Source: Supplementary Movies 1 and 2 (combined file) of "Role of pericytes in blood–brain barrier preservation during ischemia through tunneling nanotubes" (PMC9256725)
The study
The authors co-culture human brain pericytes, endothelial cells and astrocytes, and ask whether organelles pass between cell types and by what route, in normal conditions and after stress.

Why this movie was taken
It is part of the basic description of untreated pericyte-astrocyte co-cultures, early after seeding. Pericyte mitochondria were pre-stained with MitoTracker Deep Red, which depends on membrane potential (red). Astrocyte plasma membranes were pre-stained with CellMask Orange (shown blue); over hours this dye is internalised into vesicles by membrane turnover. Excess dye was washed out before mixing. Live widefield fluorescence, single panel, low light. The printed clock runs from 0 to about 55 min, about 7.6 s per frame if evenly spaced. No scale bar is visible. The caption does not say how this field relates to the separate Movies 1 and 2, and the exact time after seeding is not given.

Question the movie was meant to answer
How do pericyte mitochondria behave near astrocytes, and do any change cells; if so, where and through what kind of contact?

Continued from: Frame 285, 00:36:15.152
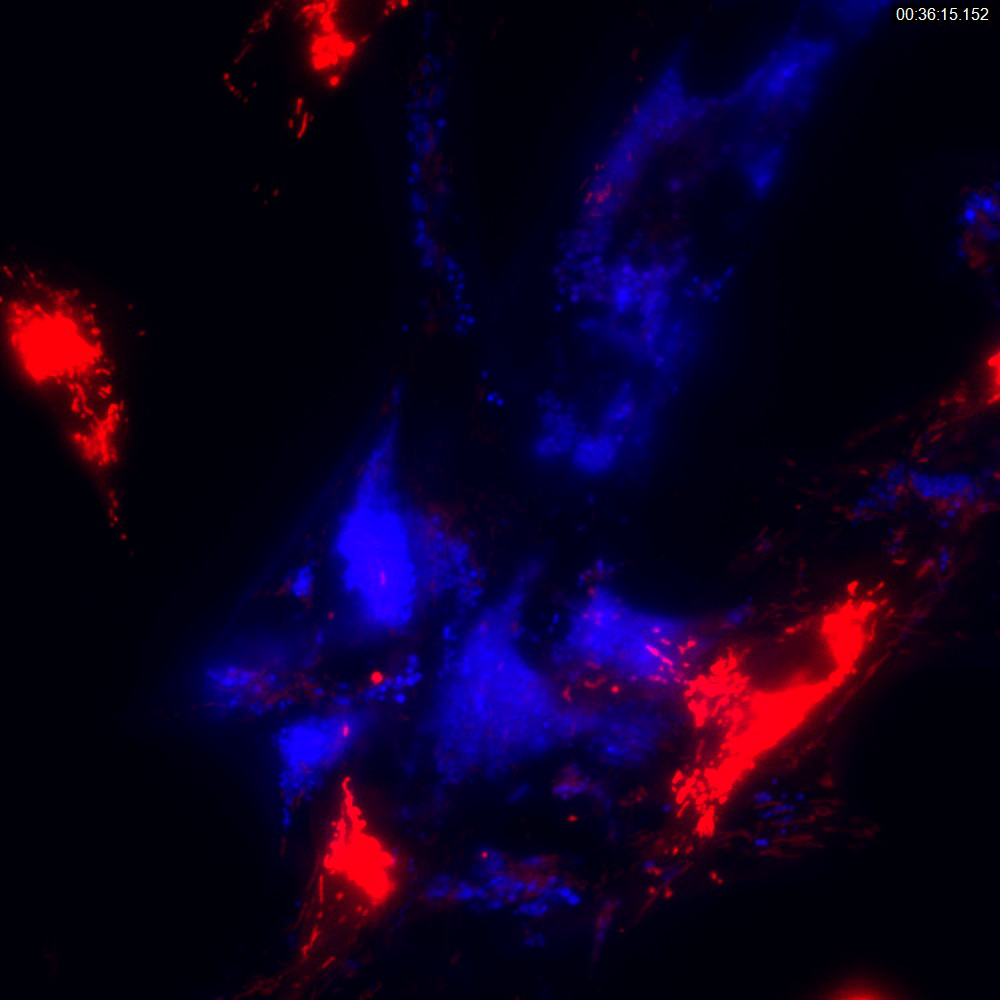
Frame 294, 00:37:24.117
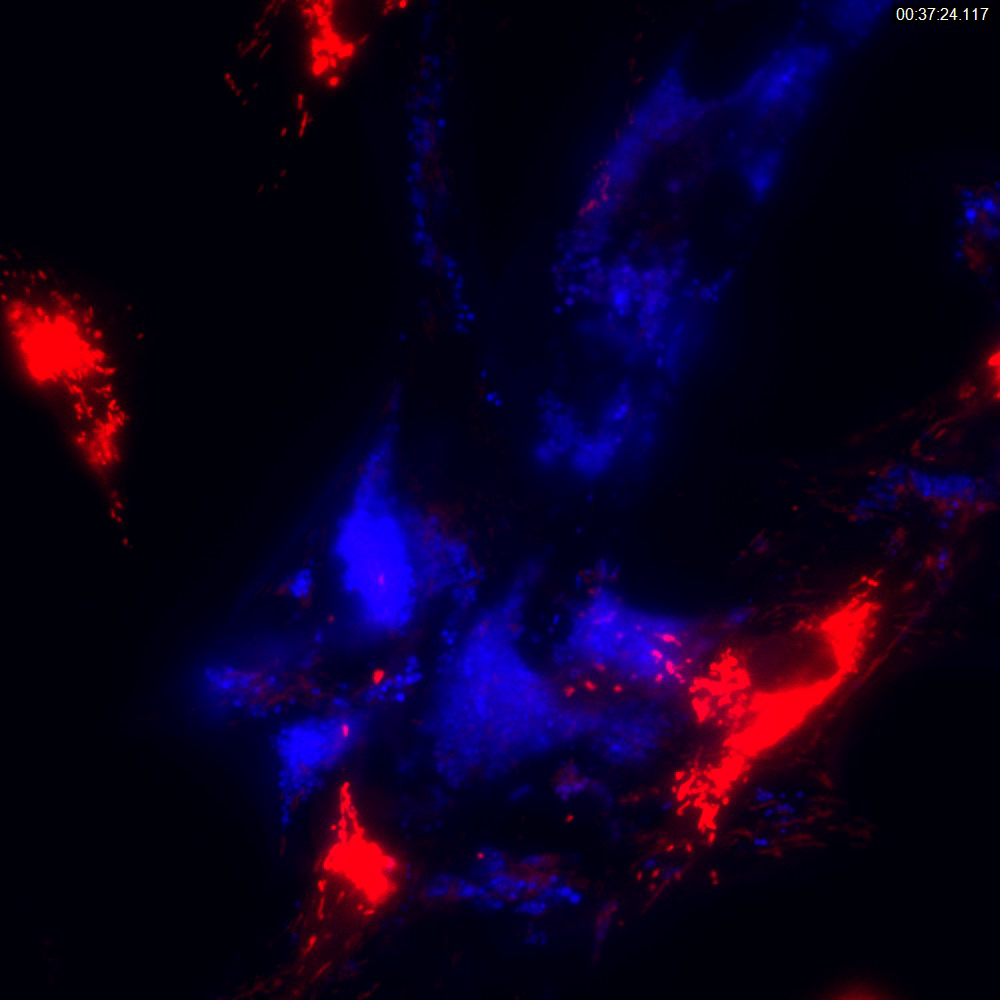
The larger pericyte's mitochondria over the upper astrocyte switch within about a minute from aligned rods to short, plump pieces, while the network behind them gathers into a more rounded, lobed edge. The pieces shuffle by about their own length without advancing deeper. Fission or rod shortening with brief motor-driven moves would explain this, though tilting out of focus would look similar. The alignment seen earlier was thus short-lived, so it is only weak evidence for a shared process.

The lower pericyte's candidate handover holds: the rod stays at the astrocyte's edge, separate from the thread tip, which neither rejoins it nor retreats clearly. This extends its residence by a minute but does not show entry. The midway mitochondrion changes from round to teardrop-shaped in place, so it can still deform while probably tethered.

Beside the uppermost astrocyte, scattered rods line up into a short chain along its border, consistent with a shared track. The neighbouring astrocyte's mitochondrion keeps its place.

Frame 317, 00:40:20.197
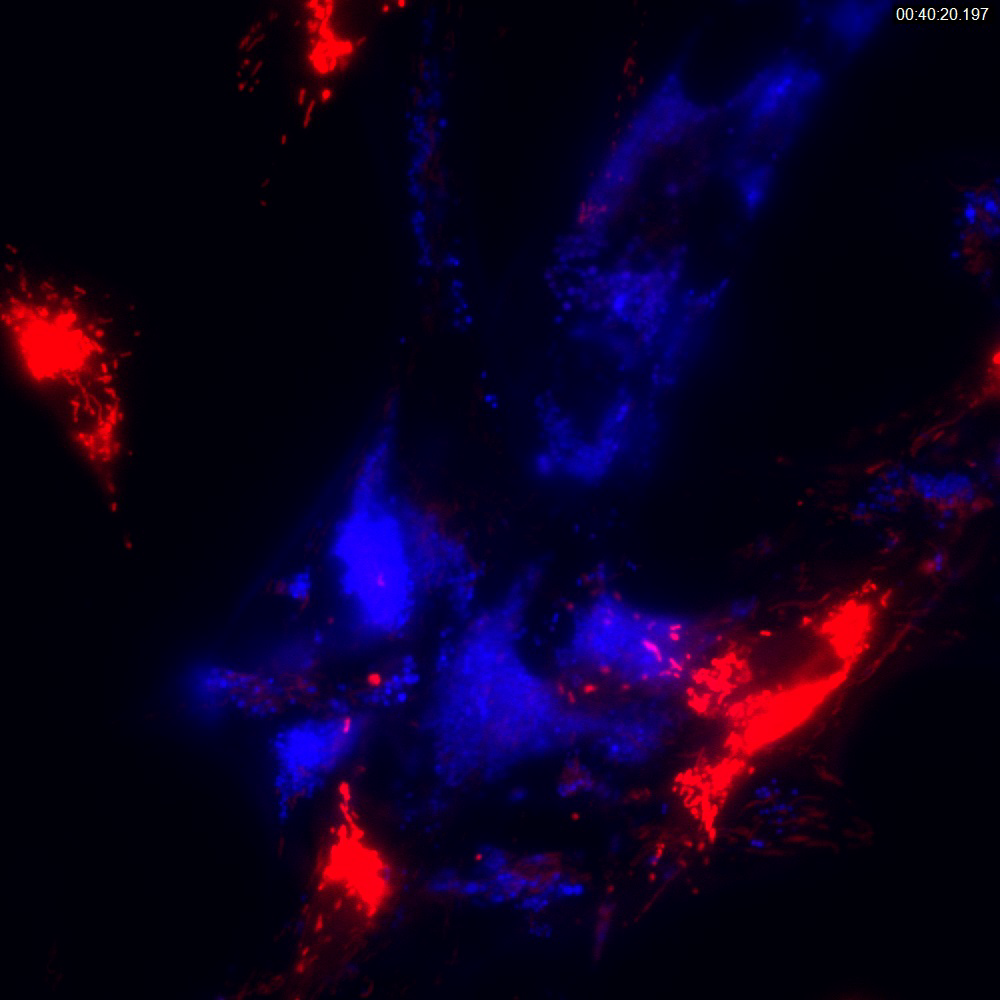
The larger pericyte's plump pieces over the upper astrocyte stretch into rods again, and for a minute or so near 38 to 39 minutes they line up along one slant that almost bridges to the network. The row then breaks up into rods pointing in different directions, none clearly deeper. Such reversal favours stretching, fusion or end-to-end contact over lasting fragmentation, and return to the same slant favours a shared track. The network also thins beside the nucleus, so remodelling again extends beyond the contact.

The lower pericyte's candidate handover outlasts another three minutes: the rod stays over the astrocyte, now slightly longer, while the thread behind it thins and ends in a bead that neither reaches nor refills the gap. Continued MitoTracker signal and shape change suggest a polarised organelle. An unlabelled pericyte process could still hold it, so entry remains unproven. The midway piece rounds up in place, and the neighbouring astrocyte's mitochondrion stays within its outline.

Beside the uppermost astrocyte, a crowded line of small mitochondria now leads from the side where its pericyte left to the cluster, which gathers and starts to move back along the border, away from that side. Traffic therefore runs both ways on what is probably one long process.

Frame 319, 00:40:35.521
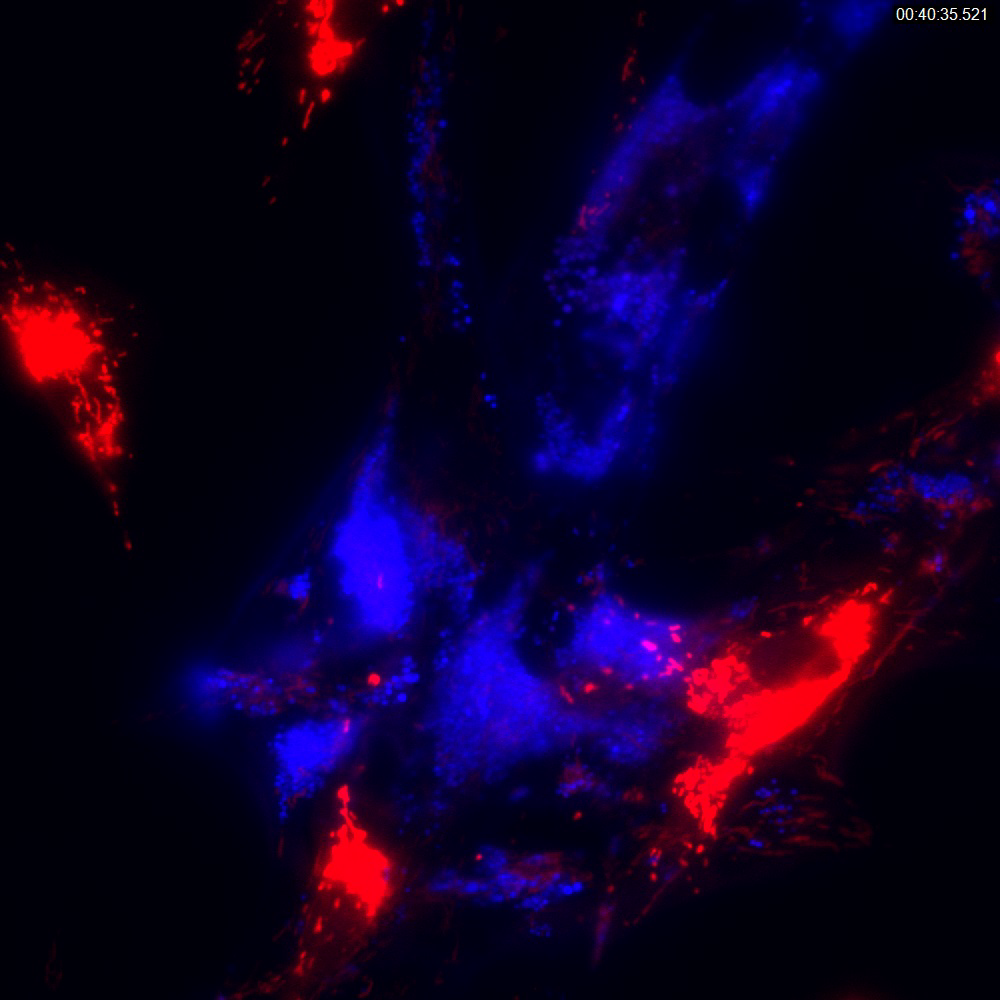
The larger pericyte's longest rod over the upper astrocyte comes apart within about 15 seconds: its front becomes a plump body almost where it lay, and its tail remains as a small separate dot between that body and the network. The two are probably separate mitochondria that had met end to end, or a brief fusion that ended; fission of one organelle would look the same. The overall signal brightens slightly in both dyes at this moment, but that cannot create the gap. The pieces go no deeper into the astrocyte, so this is local reshaping without delivery.

The lower pericyte's candidate handover is unchanged in position. The rod stays over the astrocyte's edge, and the beaded thread tip still leaves the gap open. So short an interval adds little to the case for residence and says nothing new about entry. The midway mitochondrion and the one within the neighbouring astrocyte's outline also hold their places, which fits tethering or confinement while the border mitochondria remain more mobile.

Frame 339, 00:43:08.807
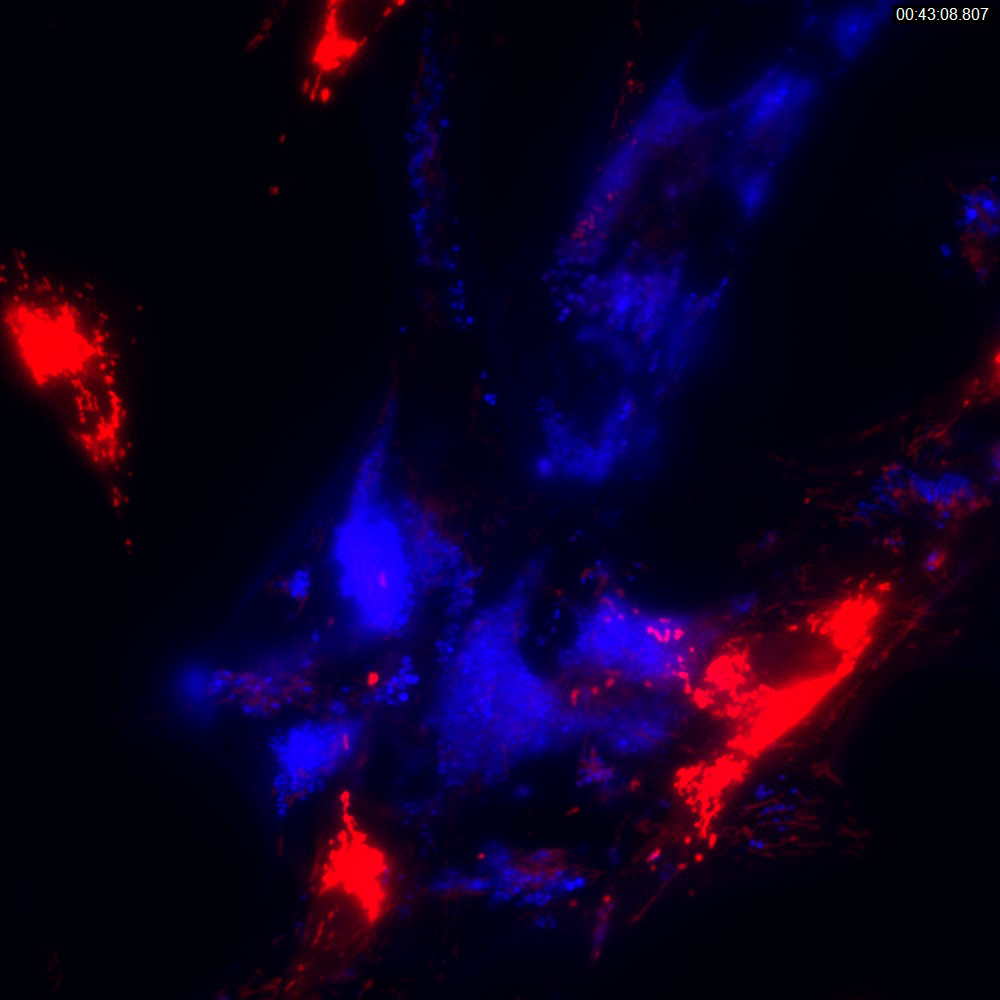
The larger pericyte's mitochondria over the upper astrocyte again line up and then recoil. Within about a minute the plump pieces lengthen and form a slanting row pointing back to the network. They then shorten, and by the end some lie in a curled, hook-like group with no clear advance into the astrocyte. This return to the same slant, after those around 36 and 38 to 39 minutes, favours a shared cytoskeletal track, probably in an overlying pericyte process, and further weakens this group as a transfer candidate.

The lower pericyte's candidate handover slides back toward the thread by about its own length and dims to roughly half, though a gap remains. Backward travel along the thread's line fits a pericyte track better than capture by the astrocyte; fading could reflect depth, bleaching or falling membrane potential. A dimmer, blurred mitochondrion-like body creeps from beside the thread tip along the same astrocyte's flank, suggesting a second route out of the focal plane.

Beside the uppermost astrocyte, the compact cluster spreads into a string of dots along the border, still joined to the line from its departed pericyte. The other upper pericyte draws back too, leaving a few isolated mitochondria away from any labelled astrocyte, so this stranding needs no astrocyte contact. The midway mitochondrion and the one in the neighbouring astrocyte's outline keep their places.

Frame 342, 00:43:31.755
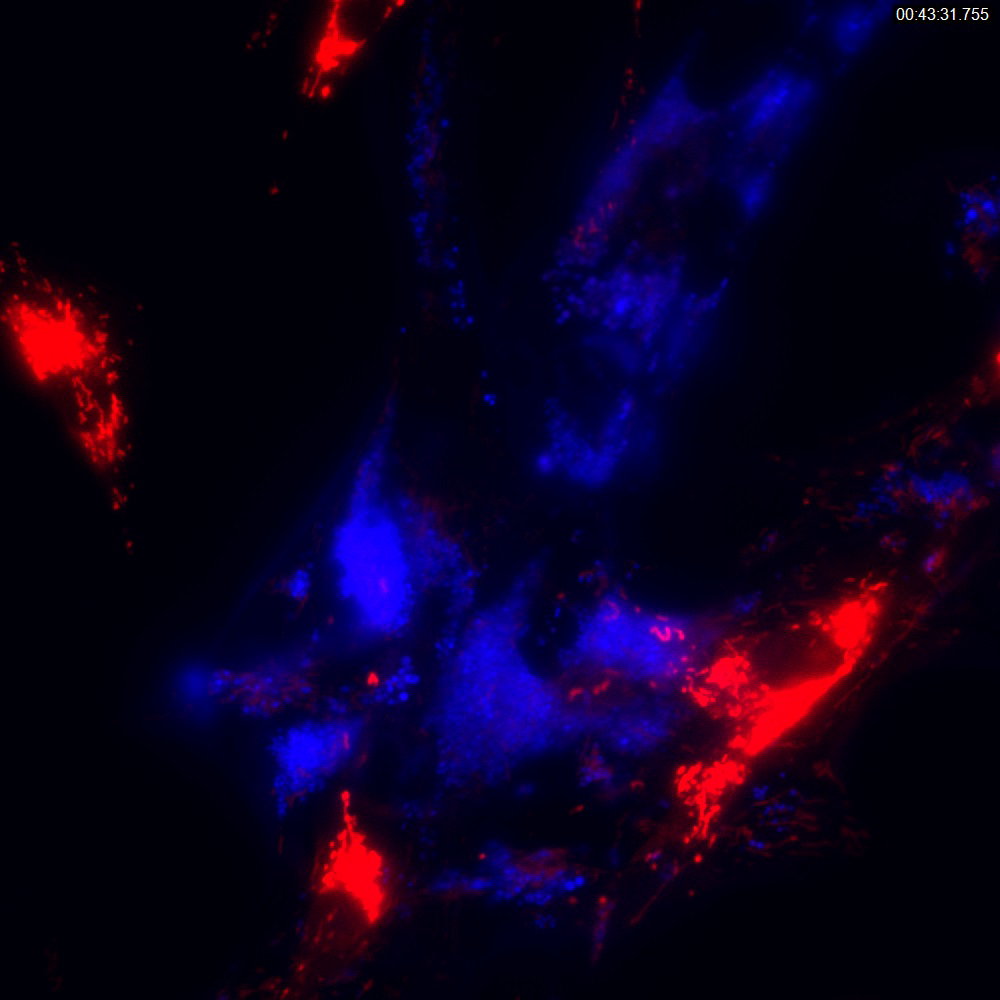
The larger pericyte's mitochondria over the upper astrocyte are reshaping and linking locally, without travelling deeper. Within about 23 seconds the hook-shaped mitochondrion and the short piece beside it close their gap to form a nearly continuous, S-shaped chain. Fusion could do this, and in other cells brief "kiss-and-run" fusions last seconds to minutes, but two coiled organelles lying end to end would look the same at this resolution. Farther into the astrocyte's outline, short pieces now read as a curved rod, again through joining or through bending into the focal plane. Coiling in place argues against these organelles being under steady pull along a straight track just now, so the case for a shared process is not strengthened.

The lower pericyte's candidate handover stays at its astrocyte's edge, still separate from the thread tip. The midway mitochondrion and the one within the neighbouring astrocyte's outline also hold position, so entry remains untested.

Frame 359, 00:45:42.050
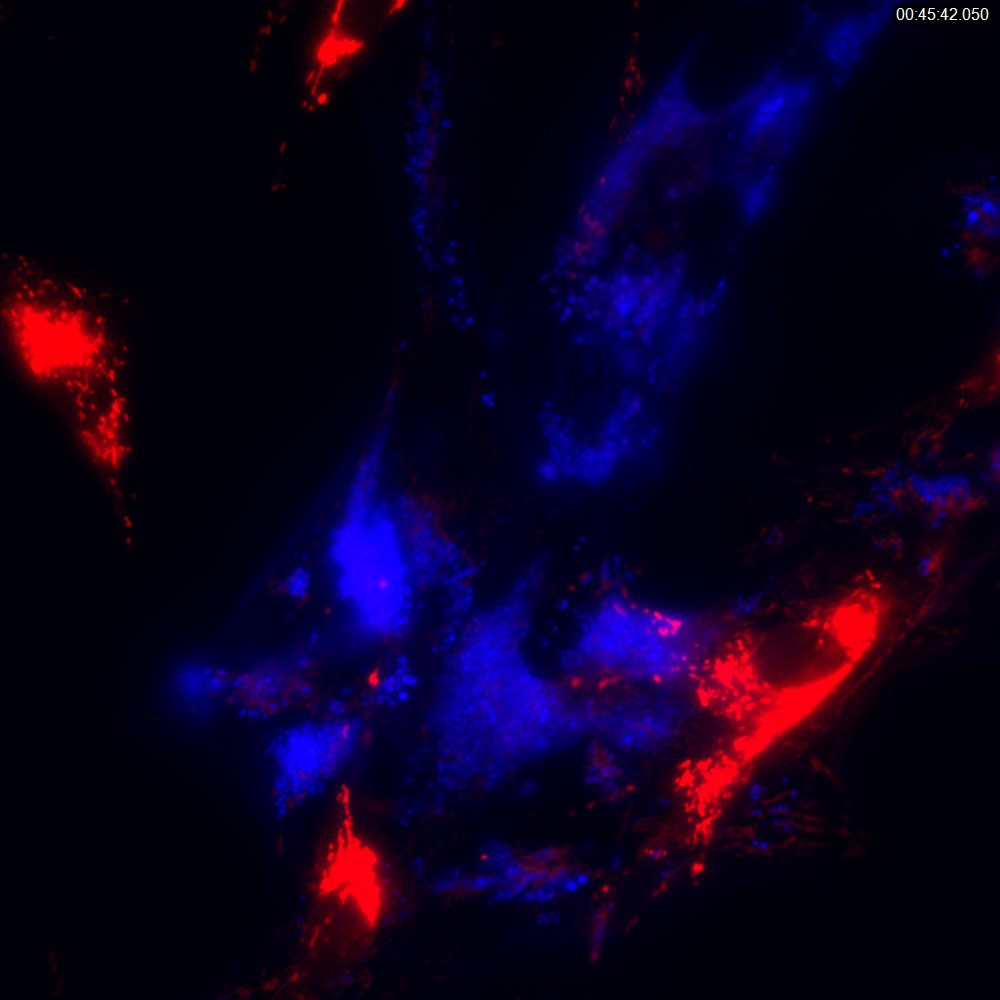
The larger pericyte's mitochondria over the upper astrocyte are separating again: the S-shaped chain opens into a zigzag, then breaks into short pieces within about 45 seconds. Some pieces briefly line up or touch again, but all end as a compact group of plump bodies near the astrocyte's upper edge. Such quick loss argues against lasting fusion; transient fusion or end-to-end contact fits better. None goes clearly deeper.

Shortening is not specific to contact. The larger pericyte's lobed network loosens into dots, and the tail of the pericyte farthest to the left, away from these astrocytes, looks granular rather than made of curled rods. A shared trend toward fission or rounding, perhaps from light stress, is possible, though the dimmer image during this interval could hide thin parts of rods.

The lower pericyte's candidate handover, about 14 minutes after separating, slides forward again by roughly its own length, so it shuttles along the thread's line instead of staying fixed to the astrocyte. The blurred body on the astrocyte's flank moves on in the same direction and draws almost level with it. The mitochondrion within the neighbouring astrocyte's outline holds its place. None of this shows entry.

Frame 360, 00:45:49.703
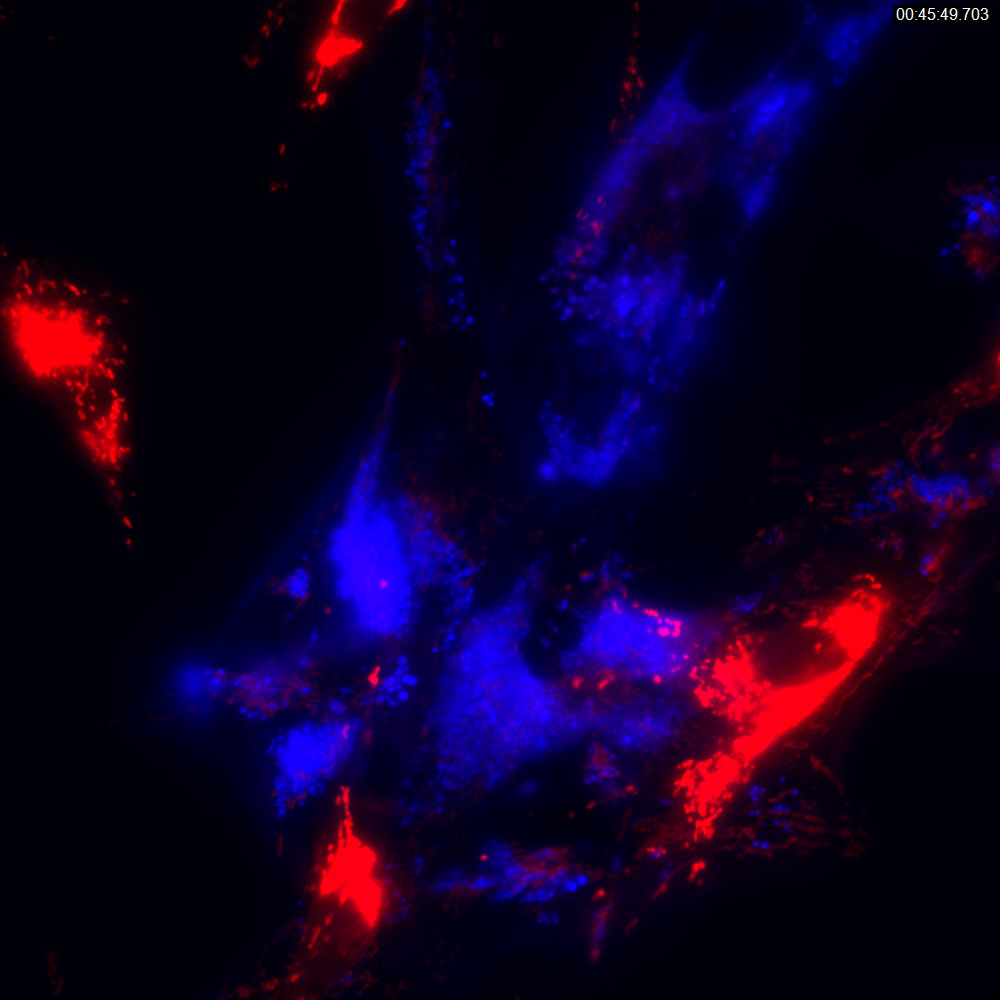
Over less than eight seconds, the pericytes show no clear new transport or handover. The larger pericyte's mitochondria over the upper astrocyte now stand out as separate plump bodies, but they occupy almost the same places. MitoTracker and CellMask both brighten by about 15 to 20% across the field at this moment without becoming sharper, so fainter organelles become visible and no burst of fission is needed.

The pericyte farthest to the left again shows short rods along its upper edge. This weakens my earlier suggestion of a shared trend toward fission or rounding, since part of that granular look was probably the dimmer signal.

The lower pericyte's candidate handover stays over its astrocyte's edge with the gap to the thread tip open, and the mitochondrion within the neighbouring astrocyte's outline also holds its place. Both still carry MitoTracker, consistent with polarised organelles, but neither shows entry.

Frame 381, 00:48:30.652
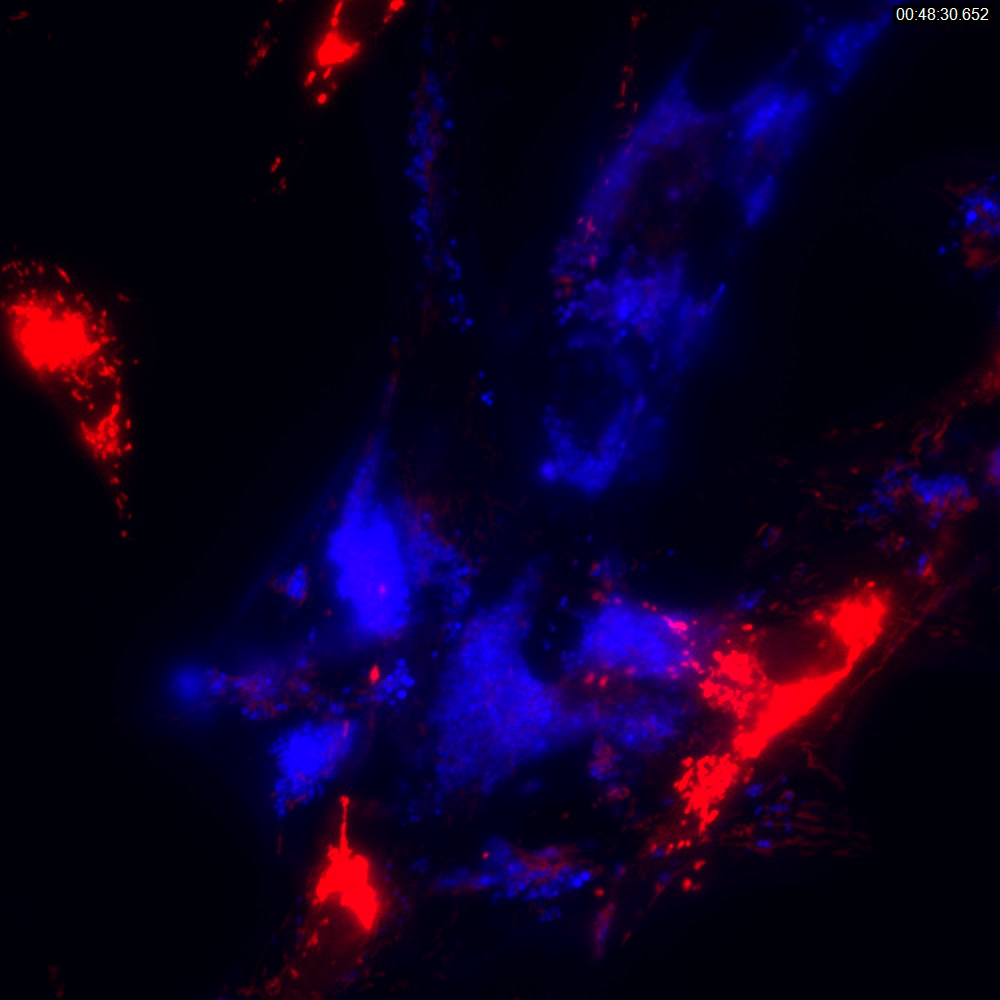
The larger pericyte's mitochondria over the upper astrocyte line up once more. Within about 25 seconds the plump pieces stretch into short rods slanting back toward the network; over the next minute they draw together, leaving a compact group at the astrocyte's upper edge and a trail of dots toward the pericyte. Repeated alignment along the same direction favours a persistent cytoskeletal track, probably in an overlying pericyte process, and further weakens this group as transferred organelles.

The lower pericyte thins its mitochondrial thread to a fine strand ending in a bead, with the tip slightly farther back. Tension along the process or mitochondrial withdrawal into the body could do this. The candidate handover does not follow, about 17 minutes after separating. On the same astrocyte's flank, the blurred body merges into a faint band that runs from near the thread tip toward the midway mitochondrion, so the pericyte may still have a process reaching that far. Tethering in such a process would explain why the midway piece elongates briefly, then compacts in place.

Beside the uppermost astrocyte, the cluster has moved back several organelle lengths along the border while the line behind it stays populated, as expected for two-way transport in one process. The mitochondrion in the neighbouring astrocyte's outline remains a dot.

